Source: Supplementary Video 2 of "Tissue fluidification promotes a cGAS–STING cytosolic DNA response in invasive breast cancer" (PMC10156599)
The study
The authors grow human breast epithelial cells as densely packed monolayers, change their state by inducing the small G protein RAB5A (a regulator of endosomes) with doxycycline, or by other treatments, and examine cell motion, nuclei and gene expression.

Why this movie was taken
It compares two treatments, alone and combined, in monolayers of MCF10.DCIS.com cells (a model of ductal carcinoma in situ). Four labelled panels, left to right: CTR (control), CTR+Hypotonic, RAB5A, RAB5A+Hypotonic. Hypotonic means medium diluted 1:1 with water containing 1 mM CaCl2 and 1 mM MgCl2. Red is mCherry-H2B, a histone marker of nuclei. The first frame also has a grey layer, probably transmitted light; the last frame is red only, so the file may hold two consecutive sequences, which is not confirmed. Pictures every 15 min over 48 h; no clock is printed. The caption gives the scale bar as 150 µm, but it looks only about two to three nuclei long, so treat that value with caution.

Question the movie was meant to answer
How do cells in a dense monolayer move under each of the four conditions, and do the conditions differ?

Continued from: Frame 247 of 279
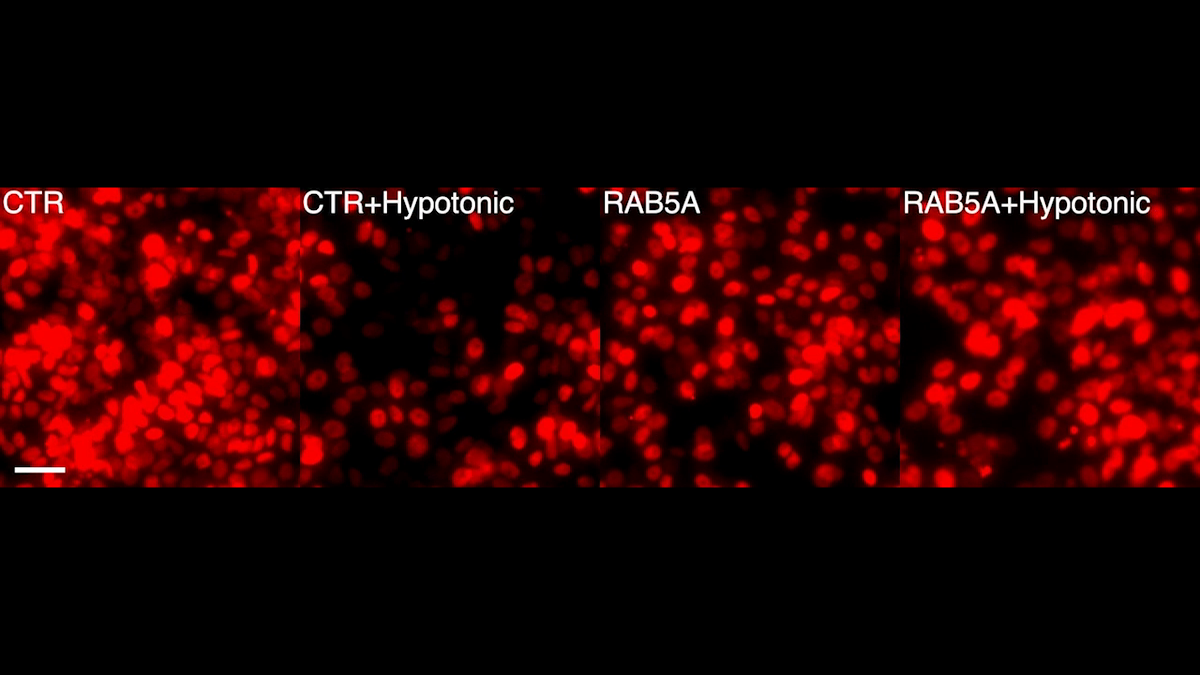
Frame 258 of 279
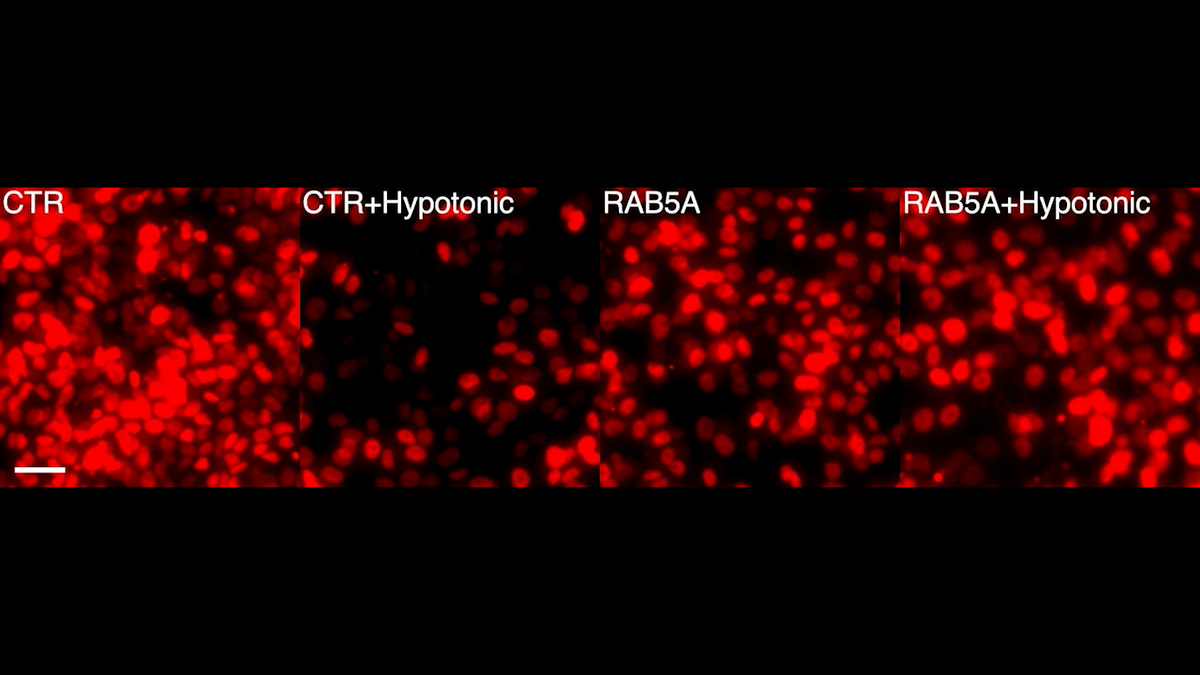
The CTR+Hypotonic sheet makes its most unified move so far and takes the lead. Nearly all its cells shift the same way, typically more than two nuclear lengths in a little over two hours; one bright nucleus first drifts sideways and then turns to join them. Hypotonic stress without added RAB5A can therefore support long-range flow, though only at times.

The RAB5A+Hypotonic cells advance together into the neighbouring dark patch, relieving one crowded group while forming others. H2B-labelled nuclei typically travel a little over one length and several reach two, and bright ones fill much of that patch. The notched cluster stretches, then resolves into a large round nucleus and a smaller one that slides away, confirming overlap; their unequal sizes make division less likely. A bright pair briefly separates, meets again and pivots into a stack, so junctions probably keep those cells together while yielding to shear. The remaining bar opens, but a dense pile builds on the crowded side, again consistent with uneven resistance to crawling.

RAB5A cells move only about half a length, reshaping their dark areas around a persistent clump. CTR's upper pile stays caged, while its elongated lower heap draws into a compact mass without net flow.

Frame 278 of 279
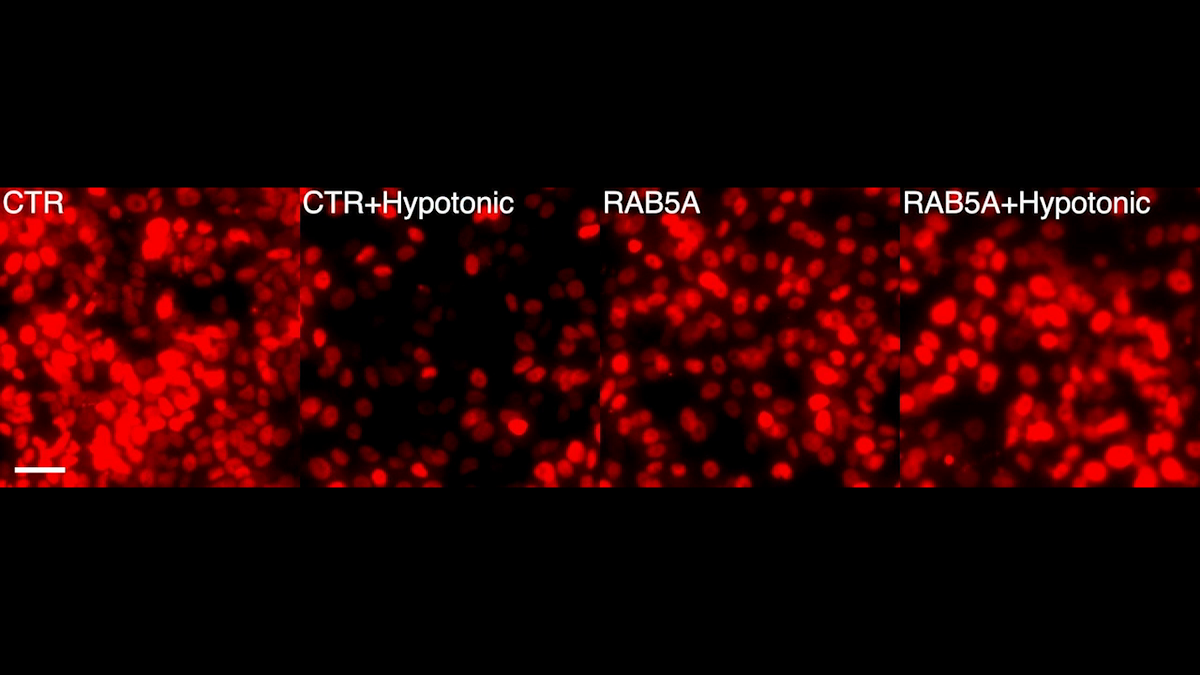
The RAB5A+Hypotonic cells pack together and relax once more while swaying sideways. Several bright H2B nuclei converge into a blurred, lobed mass, which then separates into distinct nuclei, while a nucleus below shifts just over one nuclear length and returns most of the way. A dimmer neighbour also turns back, so part of the swing may be shared. One stacked pair, probably the one noted earlier, slides steadily apart until a clear gap opens, so that contact was temporary and junctions probably yield under shear. Nuclei from the crowded side enter the lower dark patch.

CTR+Hypotonic cells drift one to two lengths, again comparable in net travel. RAB5A's clump opens while its lower dark area is reshaped, but its cells now crawl barely faster than control cells. CTR's upper pile shifts less than a length and its lower heap loosens into distinct nuclei.

Overall, the control stays the most caged. RAB5A alone mobilised the sheet and then nearly stilled again, hypotonic medium kept cells moving to the end, and the combination gave the longest streams, mostly in the earlier phase; one field cannot establish synergy or its mechanism.

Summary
Crowded MCF10.DCIS.com cells cage one another while cadherin junctions probably transmit crawling forces between neighbours. RAB5A may speed receptor and junction turnover, and hypotonic medium should swell cells, but the movie shows only nuclei. The opening is one held moment (frames 1–49). After it, about every sixth picture is repeated, which leaves 192 steps of 15 min, the full 48 h; frame 49 is therefore 0 h and one frame averages 12.5 min.

Control cells jostle, compact and loosen in lasting piles, travel about half a nuclear length between notes, and divide repeatedly (for example frames 55, 111, 136 and 156). RAB5A cells start to drift together by frame 79, stream from one side of the sheet at frames 109–143 (12.5–19.5 h; about two nuclear lengths per note), then slow until they barely exceed control at 48 h. CTR+Hypotonic cells keep moving throughout, usually one length between notes and two at frames 232–258, but change direction often; some divide. RAB5A+Hypotonic cells stream fastest at frames 93–143 (9–19.5 h), up to about seven lengths in 2.5 h at frames 109–121. Their flow then slows, turns and swirls (frames 154–192), and later sways while crowding forms and relaxes. Neighbours align but slip, suggesting junctions that couple cells without locking them.

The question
The movie answers most of it for these fields. The conditions differ: control cells stay most caged throughout; RAB5A gives a transient collective flow (peak near 15–18 h) that fades almost to control; CTR+Hypotonic gives slower-starting, sustained and changeable flow, coherent across the sheet at frames 247–258; and RAB5A+Hypotonic gives the fastest and longest streams, peaking at about 15–17 h with roughly twice the flow speed of either single treatment and five times that of control. That advantage is not constant: by frames 163–192 CTR+Hypotonic is close behind or equal, and at frames 247–258 it equals and then exceeds the combination. Control nuclei show no matching displacement at the peaks, so a drift shared by all panels does not explain them. Additivity or synergy remains unproven. One small field per condition, mosaic labelling, fast cells leaving the field, growing blur in RAB5A+Hypotonic and unknown treatment timing limit the comparison, and nuclei alone cannot reveal mechanism.

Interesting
1. Both RAB5A sheets reach peak speed at about the same time (15–18 h), but only the one in hypotonic medium stays clearly faster than control. RAB5A induction might set the timing and osmotic stress might prevent re-jamming; a flow pattern crossing a small field could mimic this. Swelling need not mean stronger pulling, since in other cells traction falls as cells swell (PMC10579240). Confidence in the pattern is moderate, in its cause low. Test by tracking larger replicate fields while measuring RAB5A level and cell volume, and by renewing the hypotonic medium.

2. Detected labelled nuclei rise from about 123 to 140 in control, probably an underestimate because piled nuclei merge, and fall from about 112 to 90 in CTR+Hypotonic. Nuclei shrink in outline by about a fifth in control but much less in CTR+Hypotonic, as expected if crowding increases only in control. Diluted nutrients might slow proliferation, but CTR+Hypotonic cells still divide (frames 126, 138, 159, 181), and flow may exchange labelled for unlabelled cells; display scaling could contribute. Confidence is moderate in the pattern, low in the cause. Test with a dye for all nuclei, EdU and a control diluted with isotonic solution.

3. Small H2B-bright bodies become more frequent in RAB5A+Hypotonic, most at about 24–28 h, and one nucleus gives way to granules within about 15 min (frames 164–165). They later become fewer, and RAB5A alone shows similar numbers, so a hypotonic effect is not shown. Some cells probably die, perhaps from mechanical stress. Confidence is moderate for death, low for a treatment effect. Test with live caspase-3/7 reporters, caspase inhibition and counts across all four conditions.

